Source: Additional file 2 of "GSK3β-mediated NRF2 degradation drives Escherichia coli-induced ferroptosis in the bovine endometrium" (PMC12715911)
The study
The authors examine endometrial tissue from cows with and without E. coli endometritis, and infect primary bovine endometrial epithelial cells (BEECs) in culture, to test whether and how ferroptosis, an iron-dependent form of cell death, is involved in the damage.

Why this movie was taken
It goes with the time course of infected BEECs. Cells in a glass-bottom dish were challenged with E. coli at 10 bacteria per cell and imaged on a live cell workstation. Red is FerroOrange, a probe that fluoresces with intracellular Fe2+; it is overlaid on a grey transmitted-light image. There is one panel. The bacteria carry no stated fluorescent label. The related experiment used infection times of 0, 1, 3 and 5 h, but no clock is printed and the movie's exact duration and frame interval are not given. The scale bar label is too small to read. The caption does not state the treatment; it is taken from the text citing the movie.

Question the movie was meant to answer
What happens to the intracellular Fe2+ signal in BEECs over time during exposure to E. coli?

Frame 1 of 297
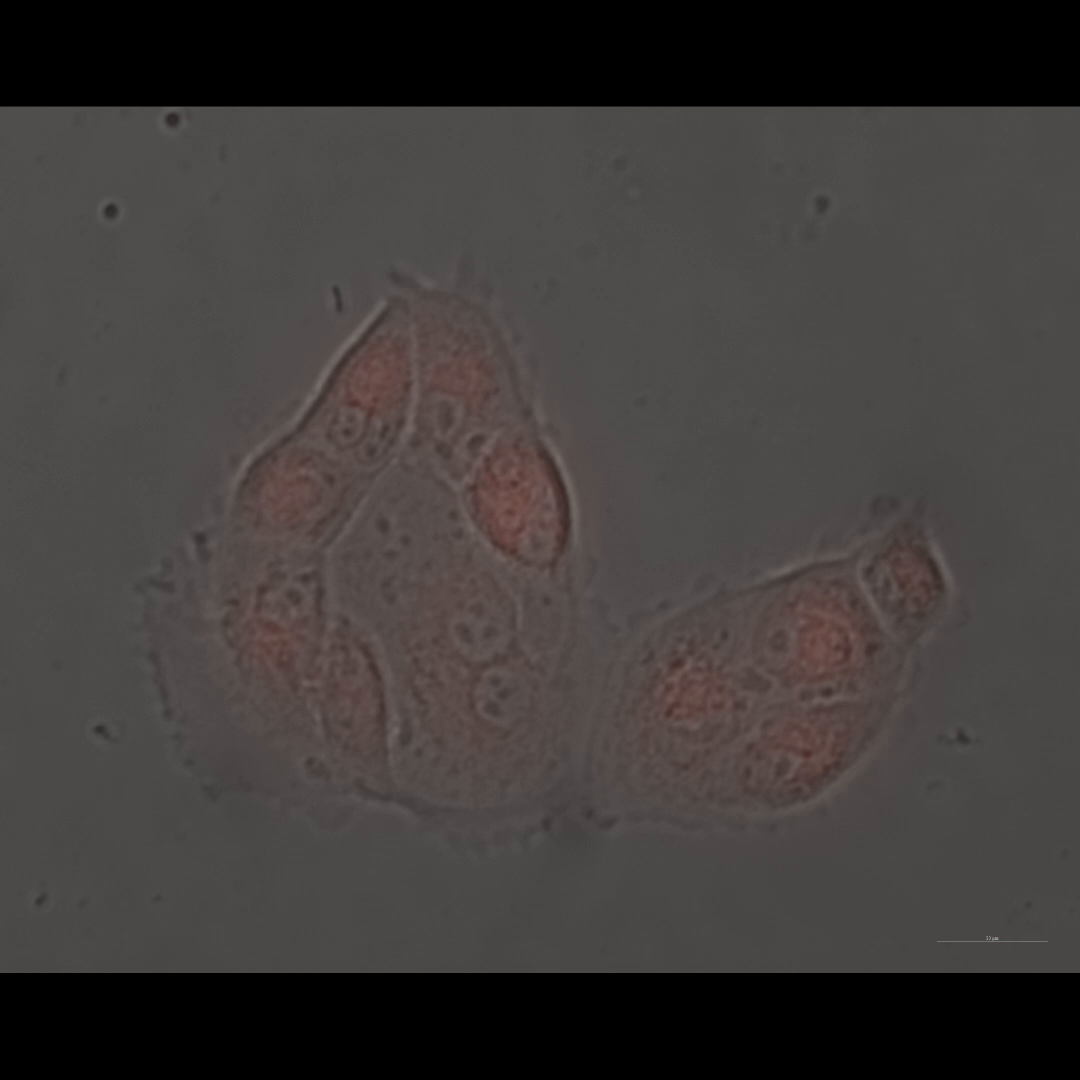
Bovine endometrial epithelial cells line the uterus as a barrier, and here they grow as two small islands whose cells meet along sharp shared borders. Such cells normally take up iron through transferrin receptors, store most of it in ferritin, and keep a small reactive Fe2+ pool for enzymes and mitochondria. If that pool expands, for example through ferritin breakdown, Fe2+ can drive lipid peroxidation, and when defences such as GPX4 fail the membranes rupture: ferroptosis. The experiment asks whether E. coli pushes the pool in that direction.

At the start, the cells look alive and intact. Their nuclei are smooth-edged with distinct nucleoli, their borders are continuous, and thin ruffled lamellipodia spread from the islands' free edges. FerroOrange reports a modest Fe2+ signal, granular and concentrated beside the nuclei, where organelles are crowded; most nuclei are comparatively dim. The level differs between cells: a compact, rounded cell at the island's edge is brightest, while the large, flat cell beside it, apparently binucleate, is faint. Thickness probably explains part of this, since a taller cell puts more probe in the light path. A few short dark rods lie outside the islands, probably E. coli, although unlabelled, and none is clearly inside a cell.

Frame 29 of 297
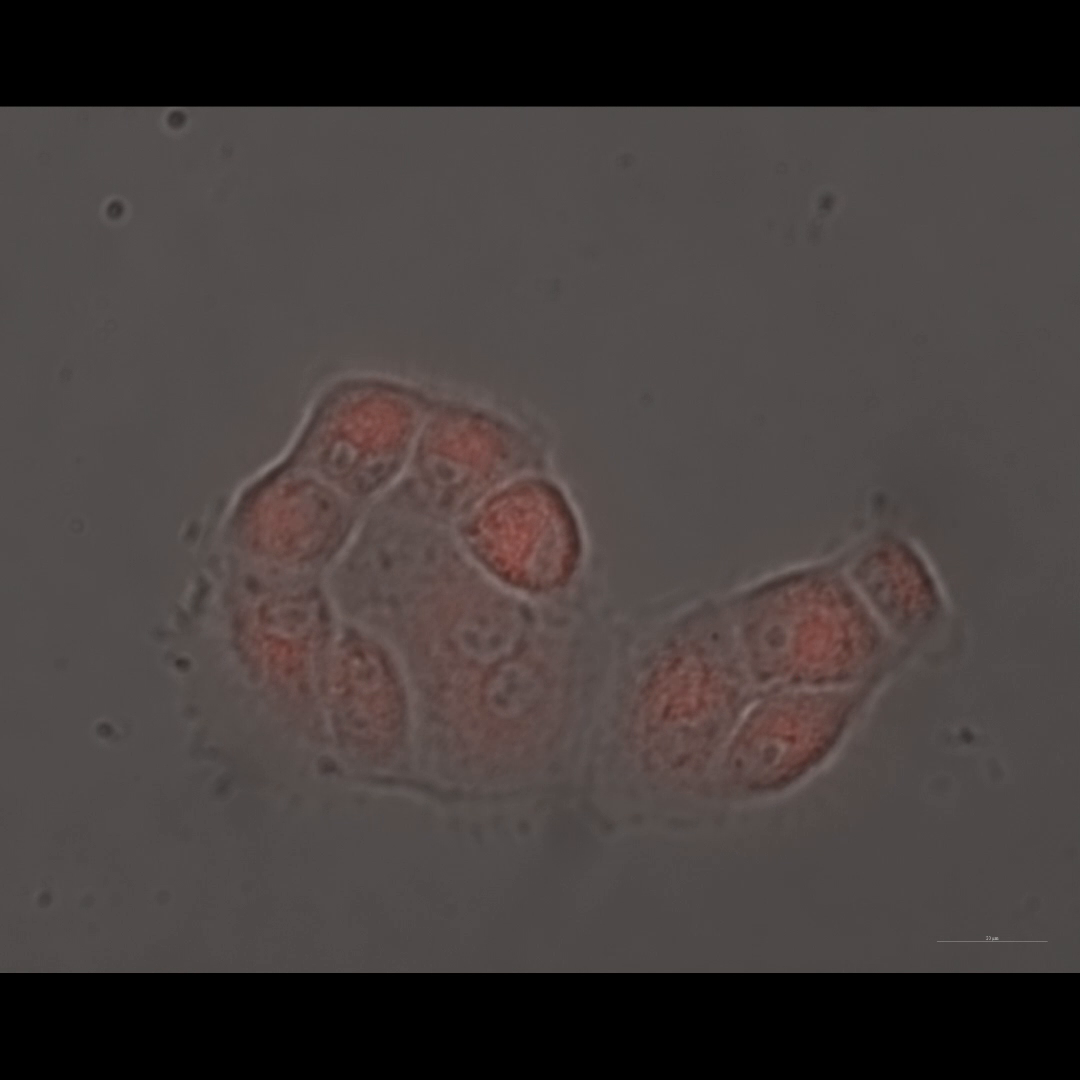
The epithelial cells are pulling in their free edges and becoming more compact, while their FerroOrange signal rises moderately. The larger island's pointed tip withdraws first, mostly in the first half of the interval, and its two cells become domed. The brightest edge cell rounds up, the thin lamella on the opposite side shrinks, and the smaller island's cells later draw in too. Actomyosin contraction with weakened matrix adhesion is a likely cause, perhaps triggered by bacterial products, although imaging stress could do the same.

The Fe2+ signal strengthens most in the compacting cells but also slightly around the nuclei of the flat cell. This fits an expanding labile pool, but thicker cells stack more probe in the light path, FerroOrange product accumulates as it reacts, and the background has brightened slightly too. The cells remain joined, with visible nucleoli and no ballooning or rupture, so this is a shape change, not yet death.

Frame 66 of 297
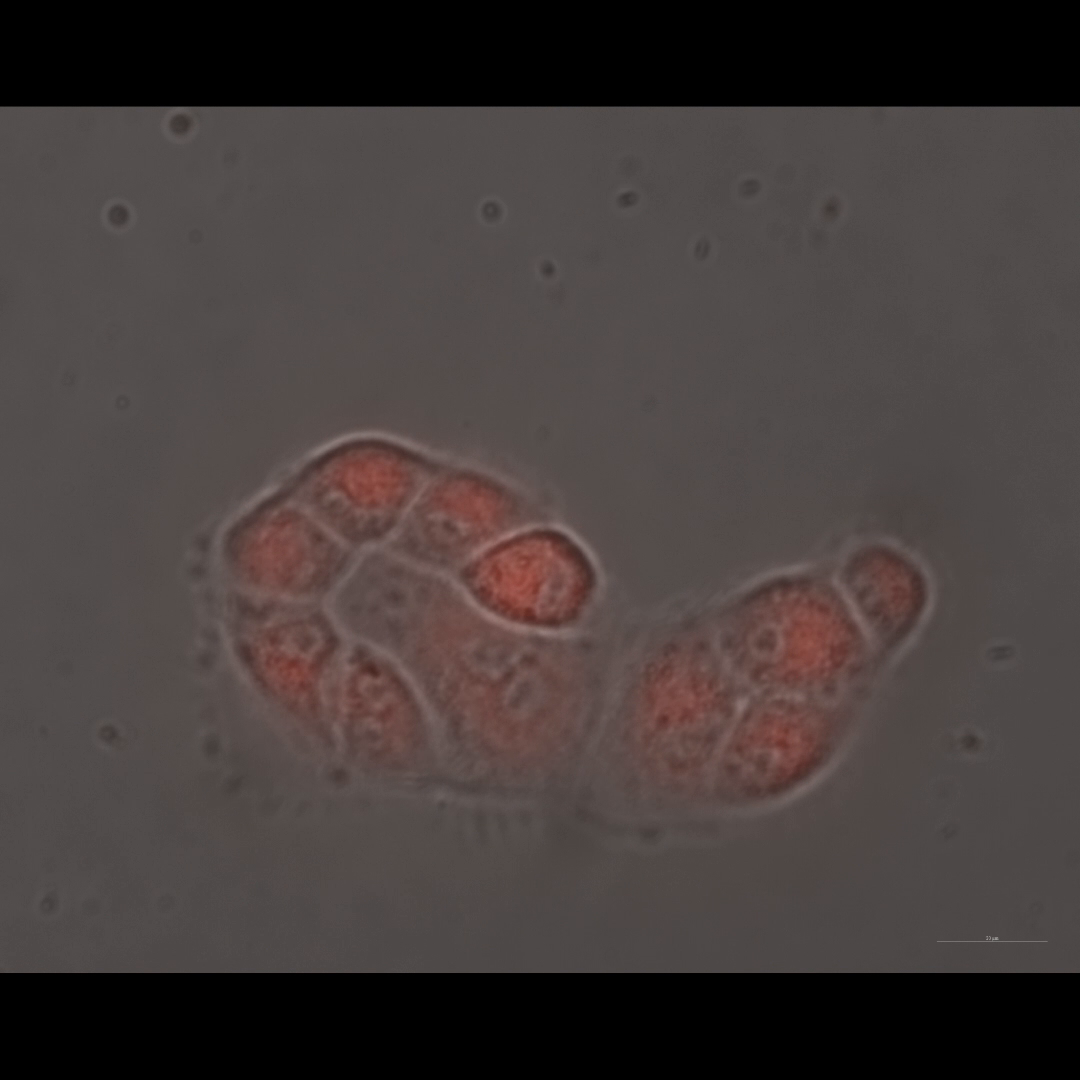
The epithelial cells keep contracting as a connected sheet while their FerroOrange signal climbs further. The larger island's outer row of cells is drawn in toward the flat binucleate cell, fastest early and then slowing. The flat cell loses area and its nuclei move closer together, and the brightest edge cell bulges into a dome. In the smaller island, the end cell rounds up. Unbroken borders suggest that cell-cell adhesion is outlasting attachment to the dish; fine comb-like strands along the larger island's lower margin are probably retraction fibres.

The Fe2+ signal rises gradually in nearly every cell, including around the flat cell's nuclei, and stays mostly perinuclear. This supports a shared increase in labile iron, perhaps from ferritin breakdown, but compaction and probe accumulation could still contribute. More dark bodies, some rod-like, now lie in the medium, probably E. coli growing or drifting into view. No cell balloons or ruptures, so the signal is rising before any visible death.

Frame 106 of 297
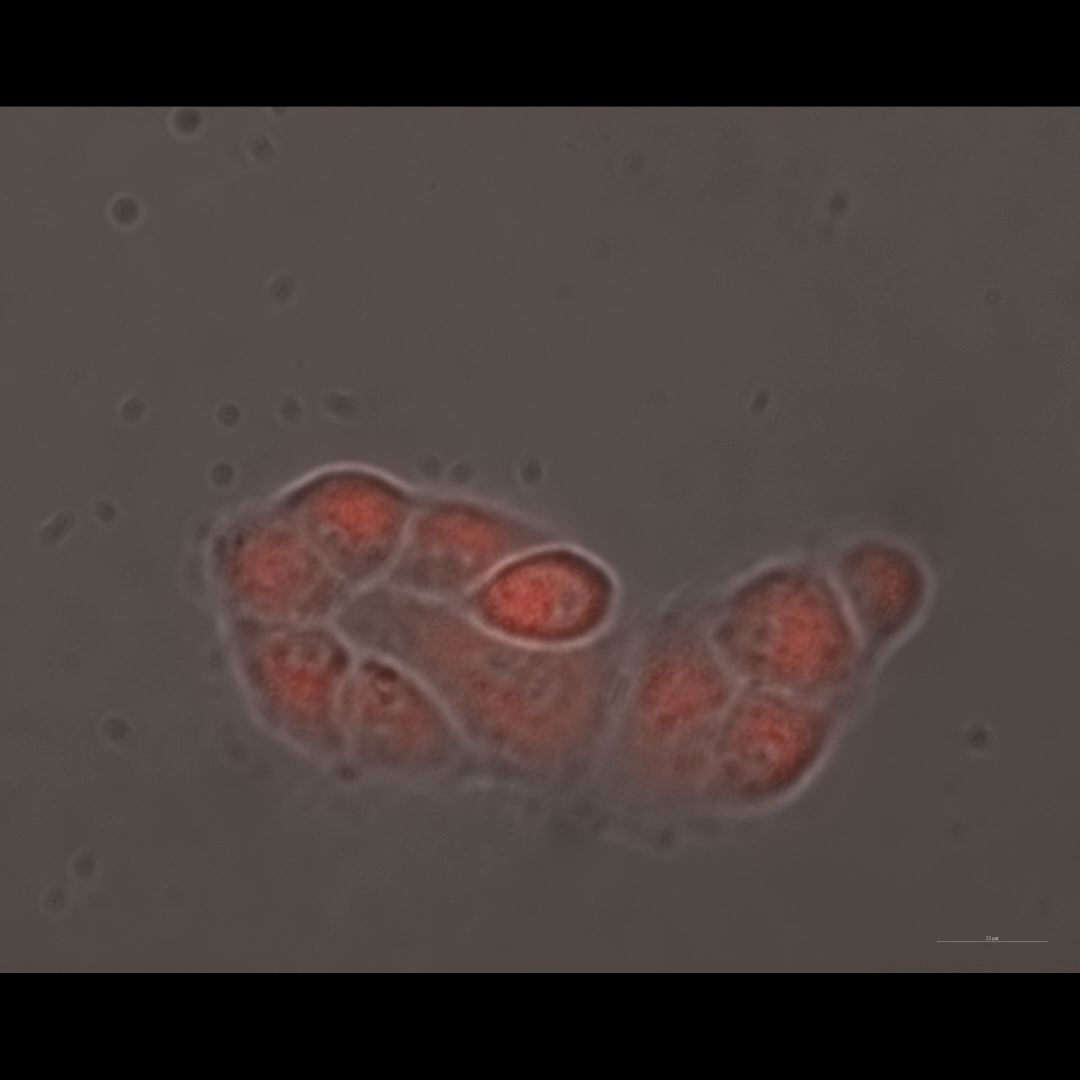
The epithelial sheet is still contracting, slowly and steadily, and the large flat cell yields most. The larger island's upper margin moves inward while the two lower cells bulge into the flat cell, squeezing it into a narrower wedge. Cells that lose their hold on the dish but keep their junctions would probably pull on and crowd their neighbours in this way. The brightest edge cell stays domed and leans outward, still attached at its inner end.

Late in the interval the outermost cell, at the larger island's far end, loses its smooth free margin and carries small dark knobs there. These could be early membrane blebs or adhering bacteria.

FerroOrange rises by about a tenth to a fifth in most cells but by about 40% around the flat cell's nuclei, from a low start. The flat cell is also being squeezed and so probably thickened, so the labile Fe2+ pool may be growing there, but thickness could explain much of this interval's gain.

More rod-like bodies, probably E. coli, now gather beside the larger island's upper edge. They change position between images, so they are swimming or drifting, and contact or entry cannot be established. Borders remain continuous and no cell ruptures, so the barrier cells are stressed but not visibly dying.

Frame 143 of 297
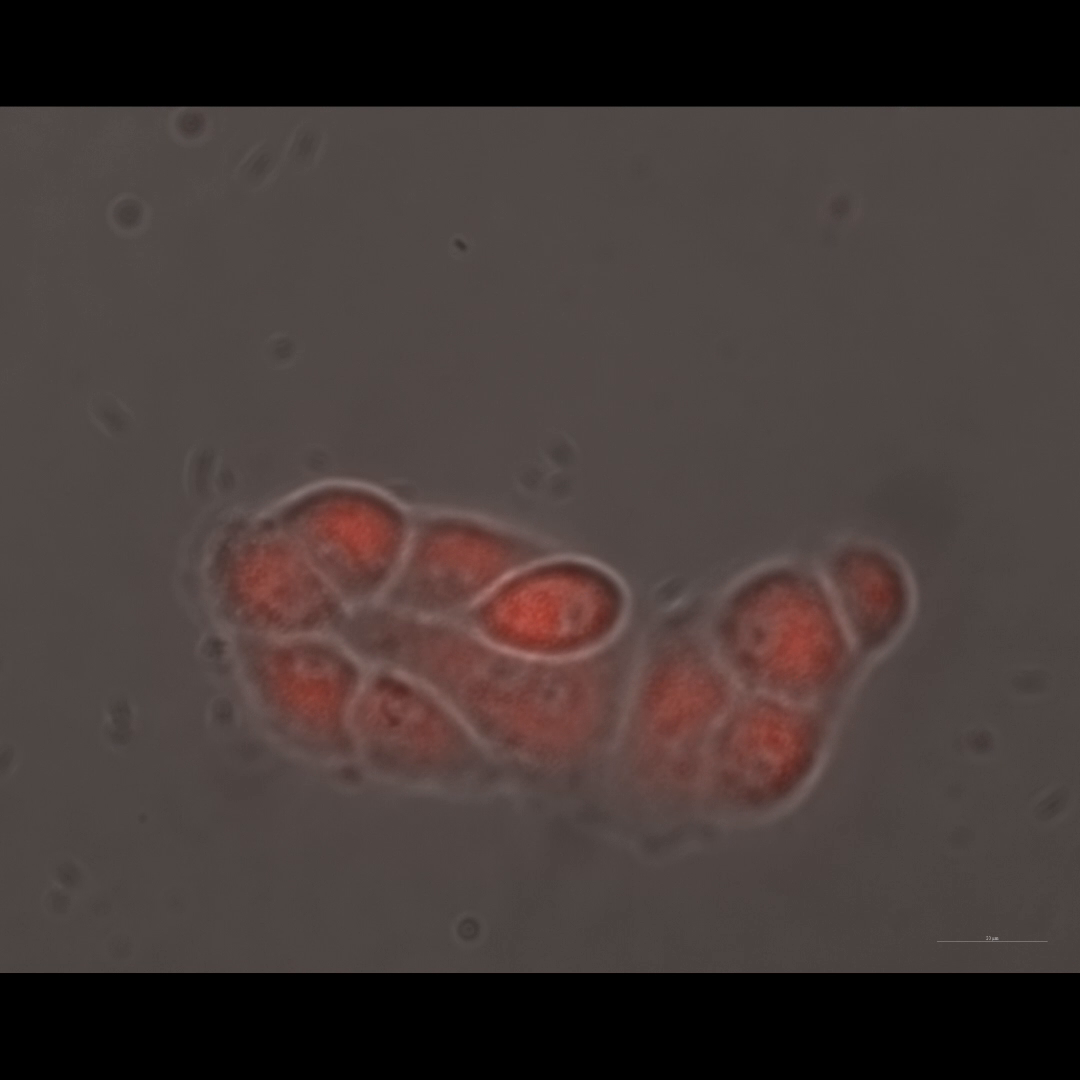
The epithelial cells go on contracting slowly, and their junctions still transmit the pull. The larger island's upper margin moves further inward, and the flat cell's inner arm narrows between its neighbours. The brightest edge cell stays domed and attached, becoming slightly more elongated. The smaller island's end cell is also drawn toward its neighbours. Where the two islands face each other, a sharper line now marks their boundary; they may be touching there, but a new junction cannot be inferred.

The outermost cell's surface becomes granular all over, with small knobs on its free margin that differ from image to image. Blebbing by an over-contracted or weakened cortex would look like this, and so would bacteria landing on it.

FerroOrange keeps climbing in every cell, by about a tenth in the brightest cell and by nearly a third around the flat cell's nuclei. The labile Fe2+ pool is probably still expanding, although thickening and probe accumulation could also contribute. The brightest cell's dimmer nucleus remains distinct, so its signal is still mainly cytoplasmic.

Probable E. coli, some paired or elongated, keep shifting around the islands, including beside the cleft between them. No cell loses its signal or ruptures, so the membranes probably still hold.

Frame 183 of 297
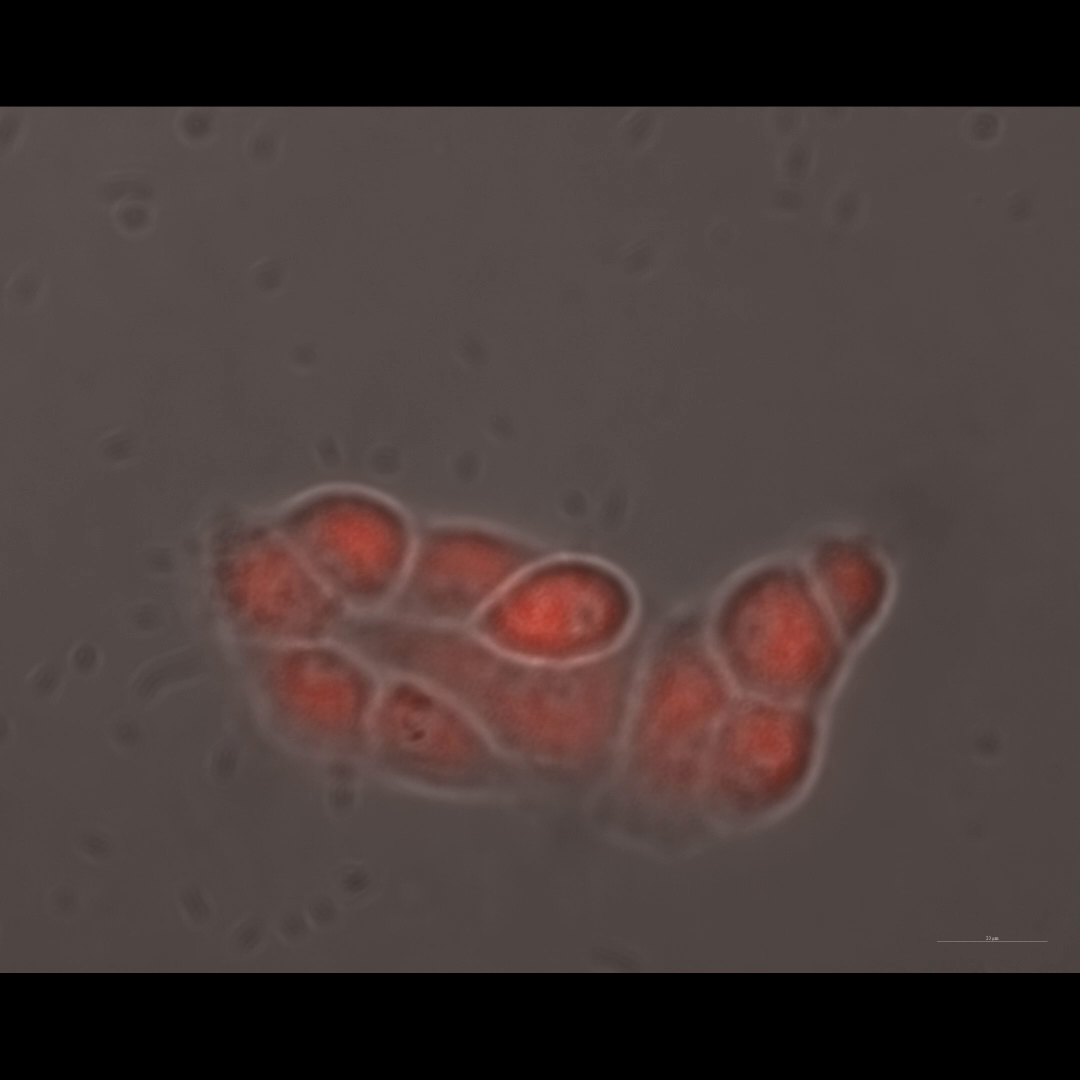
The epithelial cells are still compacting, now mostly at the islands' outer ends, so contraction continues to outpace attachment to the dish. The outermost cell of the larger island is the most disturbed: round dark knobs crowd its free margin and surface and differ in number and position from one image to the next. Their round shape fits membrane blebs better than rod-shaped bacteria, though bacteria seen end-on could look similar. The smaller island's end cell draws steadily toward its neighbour and shrinks in outline, and late in the interval its free tip becomes slightly ragged, perhaps from the same process or from a focus change. The larger island's two lower cells slide inward against the flat cell, leaving a pale, thin margin behind them.

FerroOrange goes on rising in all cells, by about a tenth in the brightest cell and about a fifth in the flat cell and the end cell. Shrinkage could concentrate the probe in the end cell, but the shared rise shows that neither iron release nor the probe has yet reached a limit.

Probable E. coli are seen around both islands, with a first increase in number near the end, which fits growth or drift into view. Cells keep their borders and their signal, so no rupture is visible yet.

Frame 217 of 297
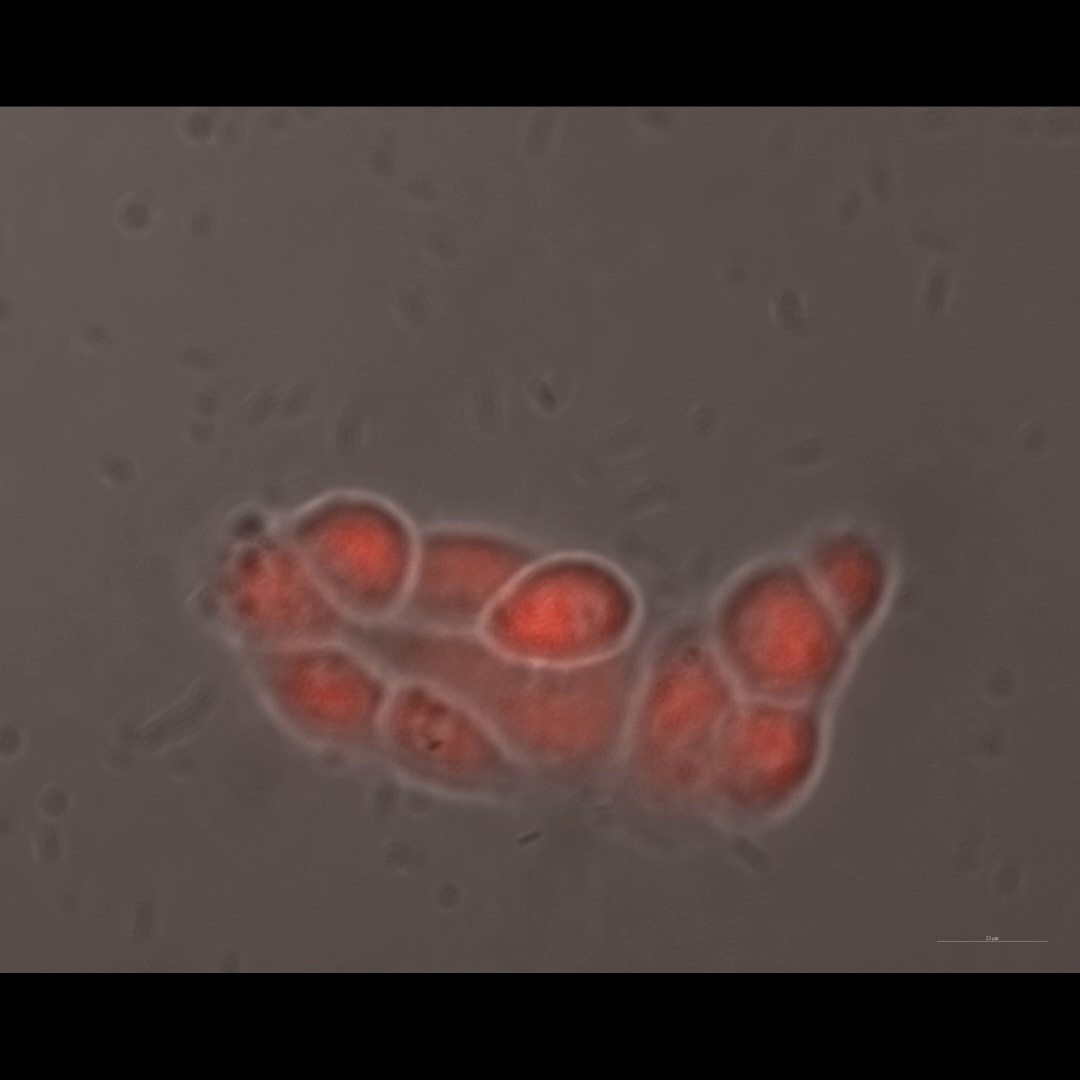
The outermost cell of the larger island, at the end away from the smaller one, is probably still blebbing, now with larger bodies. Round dark bodies, wider than the free rods, appear over its surface and free margin and are in different places in each image, while the cell keeps its place and its Fe2+ signal goes on rising. Blebs form where the membrane lifts off a weakened or over-contracted actin cortex, so this would fit the continuing contraction. They are not specific to ferroptosis, and attached bacteria or focus shifts could contribute. The smaller island's end cell is blurred rather than ragged at its tip, so its roughness was not a lasting change.

The two lower cells retract slightly further. One holds a small, angular dark body that stays with the cell from image to image, so it is either an internal structure such as a nucleolus or granule, or a firmly attached bacterium.

FerroOrange rises by about 13% in both the brightest and the flat cell, so the labile Fe2+ signal is still climbing. Rod-shaped probable E. coli are clearly more numerous around the islands. The blebbing cell has not visibly lysed, and its neighbours keep their borders.

